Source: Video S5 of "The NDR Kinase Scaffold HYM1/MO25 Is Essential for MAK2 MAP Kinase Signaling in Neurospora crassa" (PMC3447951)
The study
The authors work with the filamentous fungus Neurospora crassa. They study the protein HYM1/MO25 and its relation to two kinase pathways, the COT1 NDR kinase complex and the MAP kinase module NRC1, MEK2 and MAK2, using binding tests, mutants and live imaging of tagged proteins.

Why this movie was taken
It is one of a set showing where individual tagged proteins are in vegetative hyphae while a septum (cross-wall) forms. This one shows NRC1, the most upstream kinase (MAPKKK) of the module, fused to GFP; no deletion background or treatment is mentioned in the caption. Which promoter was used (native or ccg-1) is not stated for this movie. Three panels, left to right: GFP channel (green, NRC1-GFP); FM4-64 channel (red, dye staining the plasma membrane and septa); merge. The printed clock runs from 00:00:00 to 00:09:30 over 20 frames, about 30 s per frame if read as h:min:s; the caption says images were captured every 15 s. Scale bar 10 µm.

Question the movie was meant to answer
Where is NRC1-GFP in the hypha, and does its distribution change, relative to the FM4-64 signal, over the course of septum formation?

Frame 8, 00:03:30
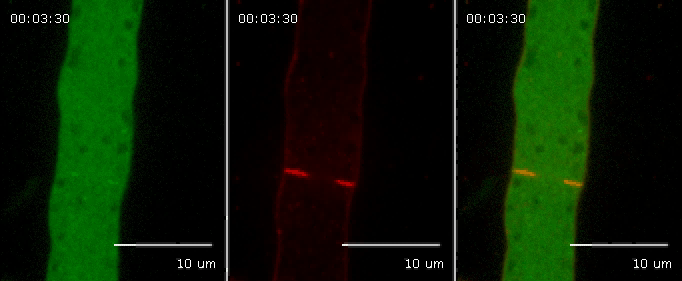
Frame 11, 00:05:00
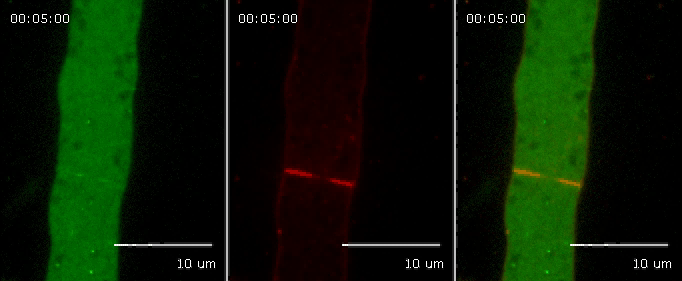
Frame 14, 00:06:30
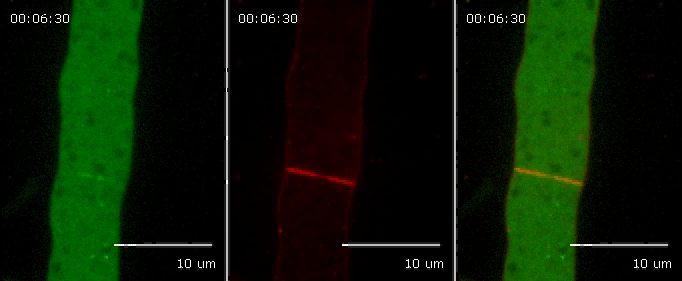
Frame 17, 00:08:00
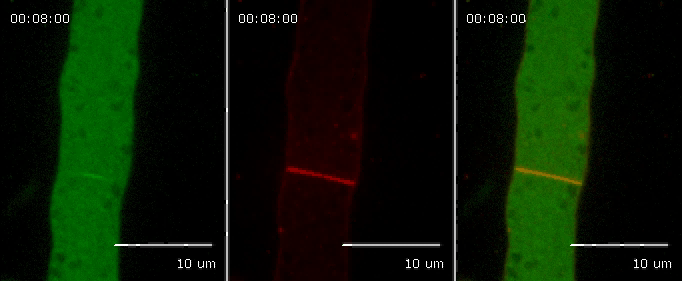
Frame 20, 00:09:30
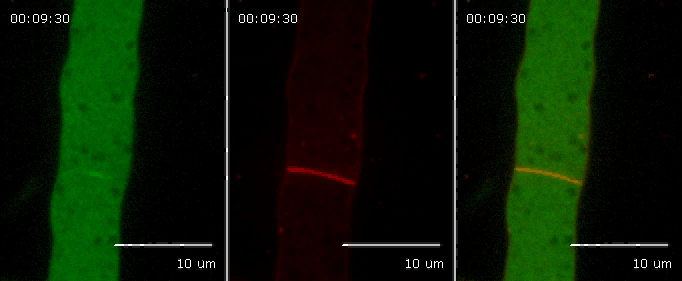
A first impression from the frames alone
NRC1-GFP narrows and brightens at the septum centre after apparent closure. Seen in frames: two streaks join into one line of about 3 µm by 00:07:30. The line then narrows to about 2.2 µm, with a core just over 1 µm, and its peak rises to about 40% above cytoplasm at 00:09:00, while FM4-64 stays bright along the whole septum and fills in at the centre. Established (PMC4011870): the Neurospora formin ring disappears at this stage, whereas the anillin-like BUD-4 remains on the inner septum. Inference: a small NRC1 fraction is re-sorted from the constriction site to the pore region, so the MAPK module may act in pore maturation or plugging as well as in constriction. The late inward narrowing does not fit simple labelling of new membrane.

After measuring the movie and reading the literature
NRC1 kinase gathers around the new septal pore
As a fungal cross-wall finishes closing, the signalling kinase NRC1 follows the closing edge inward and ends as a short bar at the centre, which is the pore accumulation that the authors already report in the caption of this very movie.

What could not be tested comes first. The movie holds only three frames (18-20) after the dye-marked membrane has closed at the centre, so a late change in NRC1 after closure cannot be measured. Cause and mechanism cannot be tested from any of these movies.

In Neurospora the cross-wall grows inward like a closing iris and leaves a small pore. In this one septum NRC1-GFP rides on the closing edge, seen in section as two faint streaks that move in with the FM4-64 membrane, meet, and become one central bar. The bar is real: 31-42% above cytoplasm, against at most 11-15% on control lines. It shortens from 2.8 to 1.6 µm at half height between frames 16 and 20, though a Gaussian fit is flatter. The brightening is not sustained: 40% belongs to frame 19, and summed central signal goes 5.3, 5.3, 6.0, 6.7, 4.9 while the flanks fall from 3.0 to 1.1. Loss at the flanks and the end of constriction account for most of it.

The related movies show the same inward track and final bar in three of three forming septa measured, for HYM1, MAK2 and MEK2. A further tightening after closure is clear in only two of six testable septa. The lower HYM1 septum narrows (SD 0.67 to 0.48 µm) and brightens (1.92 to 3.19); the lower MAK2 septum does so too, but this depends on the closure threshold. The upper MAK2 septum only trends that way, and COT1 and both MEK2 septa show no significant narrowing. A late step shared by the module is therefore not supported.

The endpoint is already published. The caption of this movie says that NRC1-GFP constricted with the ring and accumulated around the pore of the completed septum. Figure 5A shows such NRC1 septa, and the authors call the pore a possible signalling hub without an explanation. Figures 1, 4, 6 and 7 do not show NRC1 at septa. Later papers place the NRC1 adaptor STE-50 at septa and the scaffold HAM-5 at septal pores, and suggest pore formation or maintenance for the COT1 network. The comparison with formin and BUD-4 is accurately cited.

Verdict: inward movement and a short central bar are seen; narrowing is seen but overlaps closure; sustained brightening is not seen. Retention near the pore is supported. Re-sorting, and a role in pore maturation or plugging, are untested. What is left unwritten is only a time course of widths. Z-stacks of several septa for ten minutes past closure, with photobleaching of the bar, would settle it.

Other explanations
1. The late narrowing is only the tail of ring constriction, with no separate later step: about 60% for NRC1. For: FM4-64 still filling until frame 18, smooth V-shaped track, only 3 closed frames, and no significant post-closure narrowing in 4 of 6 testable septa of other proteins. Against: 2 of 6 septa (HYM1 lower, MAK2 lower) tighten for minutes after closure. It gives the same final pore bar as the best explanation.

2. Loss from the flanks without fresh central recruitment: about 50%, compatible with 1. For: outer excess falls 2.99 to 1.08, central has no lasting gain. Against as a rule: centre gains in HYM1 lower (31.7 to 48.0) and MAK2 lower (17.9 to 24.8).

3. Bowing or focus as the main cause: about 15%. For: bowing at 19-20. Against: narrowing starts at 16-17. No z-stack to exclude it.

4. Bleed-through, free GFP or new membrane alone: under 5%. Against: FM4-64 flat where GFP is peaked. Free GFP is not formally controlled; no such movie.

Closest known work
PMC3447951 (opened), nearest: same movie, same sequence and endpoint stated. Left over: only a width and intensity time course.
PMC4239118 (opened): NRC-1 adaptor STE-50 accumulates at septa, scaffold HAM-5 strongly labels septal pores, whole MAK-2 cascade said to associate with septa; a septal signalling role is suggested. Differs: no NRC-1 septation time course.
PMC3998894 (opened): COT-1 joins after constriction starts and strongly labels the mature pore; suggests the MOR network acts in ending constriction and in pore formation/maintenance. Same reasoning, different kinases.
PMC4011870 (opened): formin covers the innermost third and then disappears; BUD-4 stays on the inner half. The first reader's citation is accurate. Differs: no MAPK.
PMC10023807 (not opened): pore-plugging genes, a lead only.

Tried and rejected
Sustained NRC1 brightening: rejected, central excess back to 4.90 at frame 20.
A late tightening shared by the whole module: rejected as a general claim after a post-closure test on all septa. MEK2 left SD 1.03 to 1.04 (rho 0.12, p 0.78); MEK2 right SD 1.18 to 1.13 (rho -0.33, p 0.12) with falling outer signal (5.24 to 3.96, p 0.0006) and no central gain; COT1 SD 1.18 to 1.07 (rho 0.08, p 0.76), central 3.51 to 3.06; MAK2 upper SD 1.23 to 0.77 (rho -0.52, p 0.15) (80% threshold). Frames are autocorrelated, so p values are only a guide. MAK2 lower counts as closed from frame 1 only at the 80% threshold; at 85% just 4 frames remain and show no narrowing, because its FM4-64 ratio drifts between 0.81 and 0.96.
The first COT1 measurement had a biased background and was redone with two-sided local background. SD values differ between checks because the background differs.
Gaussian fits before frame 14 do not suit two streaks and were discarded. Saturation was checked and not found; bleed-through is unlikely from the profiles.

